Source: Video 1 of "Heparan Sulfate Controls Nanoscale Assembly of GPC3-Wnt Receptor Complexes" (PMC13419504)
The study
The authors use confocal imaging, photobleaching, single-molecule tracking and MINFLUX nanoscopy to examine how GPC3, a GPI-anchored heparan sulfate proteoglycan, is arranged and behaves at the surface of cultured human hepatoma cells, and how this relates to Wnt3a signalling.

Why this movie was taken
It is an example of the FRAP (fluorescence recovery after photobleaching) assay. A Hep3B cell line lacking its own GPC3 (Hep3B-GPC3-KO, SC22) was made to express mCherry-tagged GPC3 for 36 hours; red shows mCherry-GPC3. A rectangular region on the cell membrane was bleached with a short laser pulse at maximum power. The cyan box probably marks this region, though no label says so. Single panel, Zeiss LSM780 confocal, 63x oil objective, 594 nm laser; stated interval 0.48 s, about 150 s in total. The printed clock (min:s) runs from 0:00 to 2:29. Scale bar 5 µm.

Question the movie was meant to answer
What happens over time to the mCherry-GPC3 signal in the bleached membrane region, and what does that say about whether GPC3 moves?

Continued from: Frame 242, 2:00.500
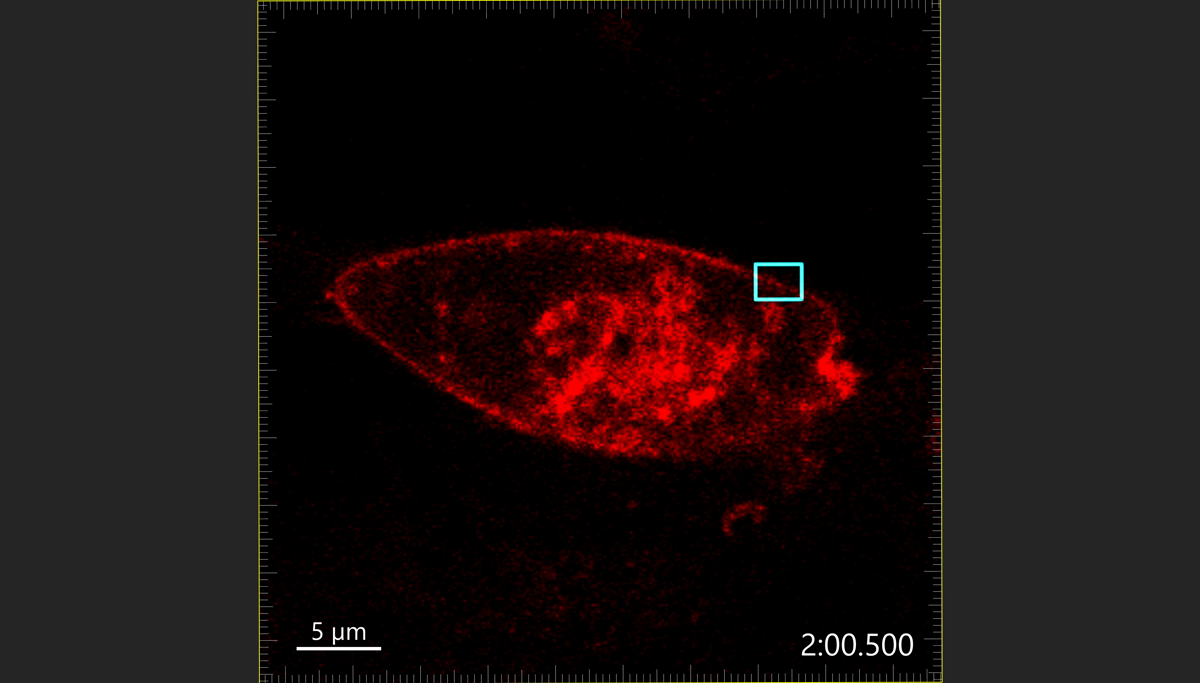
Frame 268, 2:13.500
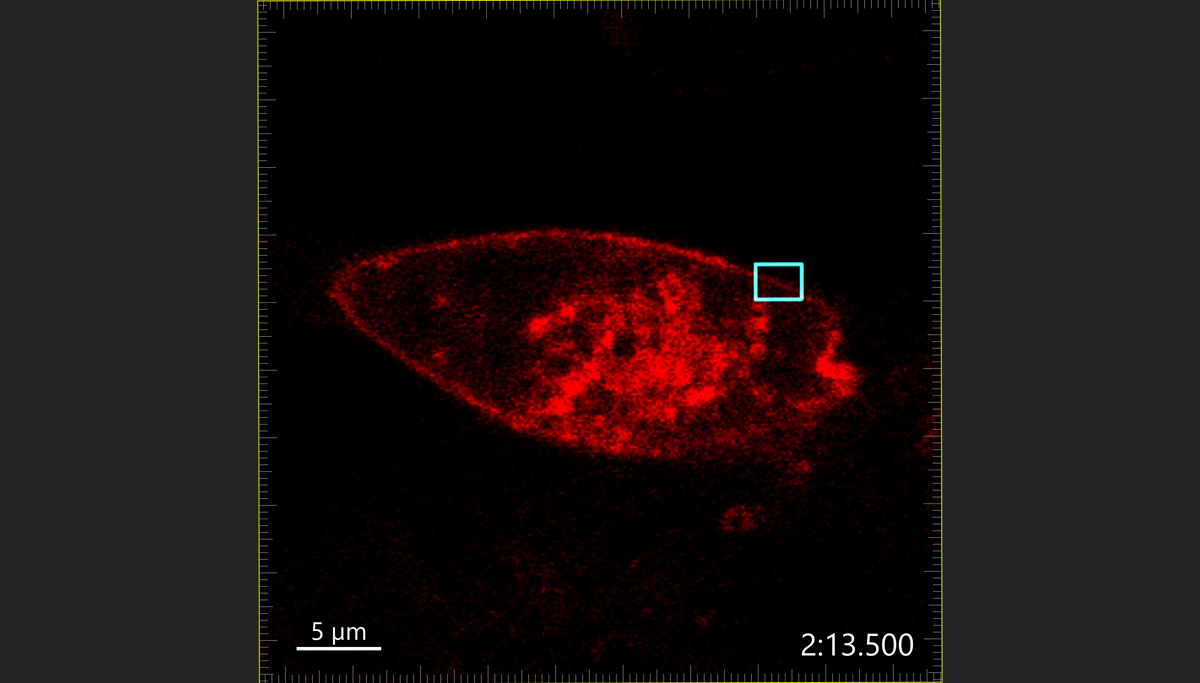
GPC3 in the bleached membrane shows no clear further change, staying at a little over 60% of its starting level from 2:01 to 2:13.5. The return has slowed nearly to a plateau with about half the lost signal restored. Fast, free diffusion would have filled much more of this gap by now. What is left could be GPC3 held by clusters or binding, or simply a slow tail; the flattening alone does not decide.

The GPC3-bearing membrane beneath the gap regains a compact patch by 2:02.5, which shifts toward the long body. By 2:13.5 it forms a short beaded column, its upper bead about 1.5 µm below the surface and its lowest about 4 µm. This strengthens the case for a tubule or string of endosomes, perhaps aligned on a microtubule, over a carrier docking at the membrane; no surface burst accompanies it.

The strand below the cell shortens from an arch into a compact piece, then shows a small ring-like outline. A retraction fibre curling up or a vesicle-like swelling could explain it; one optical section cannot tell.

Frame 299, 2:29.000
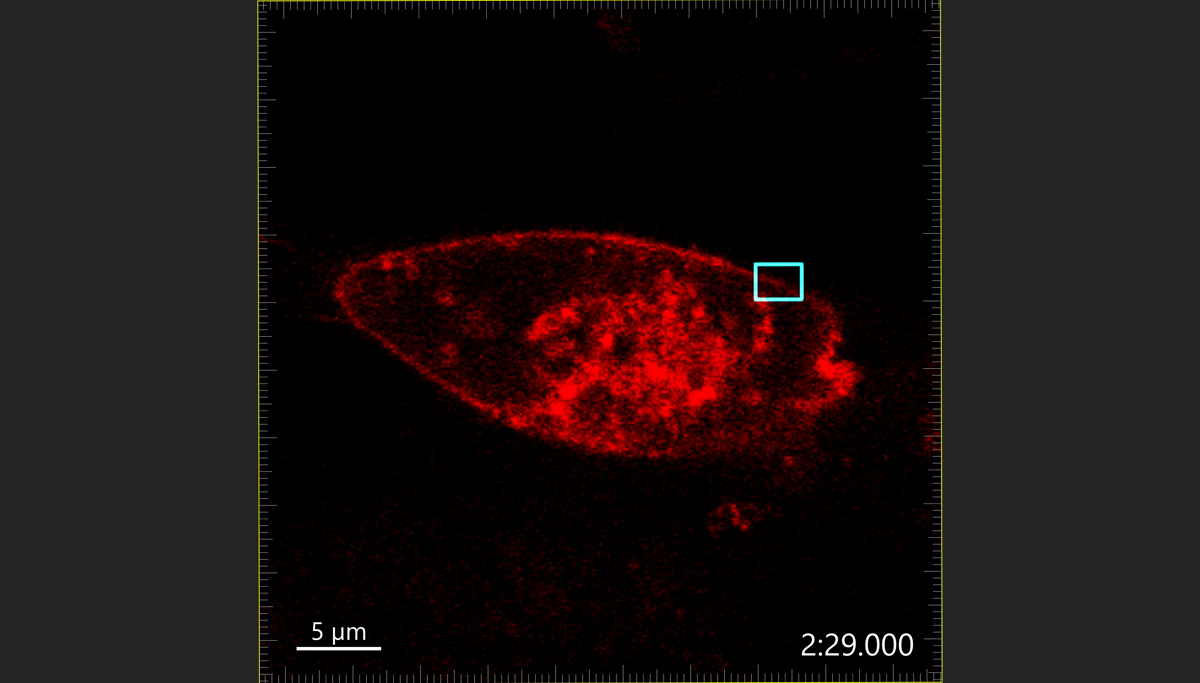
GPC3 has partly refilled the bleached membrane by the end of the recording. From 2:14 to 2:29 the boxed stretch averages about 65% of its starting level, meaning roughly half of what the pulse removed has returned, most of it in the first minute or so. The unbleached rim lost only a few per cent over the movie, so imaging alone does not explain the remaining deficit. GPC3 at this site is therefore mobile but slow. If nearly all of it moves, diffusion along the rim would be around 0.02–0.04 µm²/s; a faster fraction mixed with held molecules would give a similar curve. Clustering and heparan sulfate-mediated binding remain guesses, and one cell with a single unbleached frame gives only a rough mobile fraction.

The beaded GPC3 column beneath the gap persists and its upper bead reaches to about 1 µm below the bleached membrane, the closest approach seen. The surface above shows no burst, so this again suits a tubule or endosome string rather than delivery. Small GPC3 puncta beside the tapered tip become more distinct, probably endosomes or carriers, while larger ones deeper in the cell have been visible since the start. The tip rounds and draws back slightly, still trailing its fine fibre.

The ring below the cell opens into a horseshoe of beads, making a curled or folded fibre likelier than a vesicle-like swelling.

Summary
GPC3 is held in the outer leaflet of the hepatoma cell's plasma membrane by a GPI anchor, so it can in principle slide sideways. The cell also keeps a large GPC3 store inside, probably ER, Golgi and endosomes, which could supply the surface. At 0:00 mCherry-GPC3 lined the whole rim, tapering along the boxed stretch of about 3 µm to roughly two-thirds of the long-body level. By 0.5 s the laser had darkened GPC3 there; the protein itself presumably stayed.

Over the next two and a half minutes unbleached GPC3 returned slowly. The boxed membrane rose from about a quarter of its starting level just after the pulse to half by 46.5 s and about 60% by 1:26. It then flattened near 65%, while the unbleached rim on both sides stayed nearly steady.

The internal store kept rearranging and sent several GPC3-bearing structures beneath the gap, ending as a beaded column, but no fusion with the surface was seen. The tapered tip drew back, lost its bright patch and trailed a fine fibre.

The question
About half of the signal lost at the pulse came back within 150 s, so GPC3 does move in the membrane, but slowly. The intact rim at 0:00, the gap by 0.5 s and the averaged levels at 46.5 s, 1:26 and 2:29 show this. Single frames are too noisy to show it, and the long-body rim is a misleading reference because it was brighter before the pulse. Early recovery led on the long-body side, where unbleached GPC3 was richer, and no internal carrier was seen to fuse. Lateral diffusion is therefore the likelier source.

The movie answers partly. A single slow population, near 0.02–0.04 µm²/s, and a mobile pool mixed with held molecules fit about equally well, since diffusion along a line has a long tail. There is one unbleached frame and one cell, and mCherry dark-state recovery may add to the earliest rise. Nothing here identifies what slows GPC3: clustering, heparan sulfate contacts or drag on its bulky outer part. Curves from many cells, a longer recording, bleached stretches of different lengths and a GPC3 lacking heparan sulfate would separate these.

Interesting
First, GPC3-bearing membrane repeatedly approached the gap: patches at about 0:53 and from 1:30 came to within 2 µm, and by 2:29 a beaded column reached to about 1 µm. It could be an endosomal tubule or carriers on a microtubule. Its appearance is clear; its identity and any link to bleaching are uncertain. Rab5, Rab11 and tubulin markers, nocodazole, and unbleached control sites would test this.

Second, a GPC3-bearing strand below the cell bent, beaded, arched by 2:00.5, curled into a ring and opened into a horseshoe. It may be a retraction fibre, which could leave GPC3, and perhaps bound Wnt, outside the cell body. I am moderately confident it is flexible, but not that it is attached. Z-stacks with a membrane dye and a migrasome marker such as TSPAN4 would help.

Third, the tapered tip withdrew by roughly 1 µm while its bright GPC3 patch fell to about half. A fine GPC3-bearing fibre beside it became clearer, and puncta near it grew more distinct by 2:29. GPC3 could be left on the fibre, spread along the rim or taken up as the edge retracts, but this is a guess; a focus change could explain part of it. Surface-only labelling with and without dynamin inhibition, imaged in three dimensions, could test it.

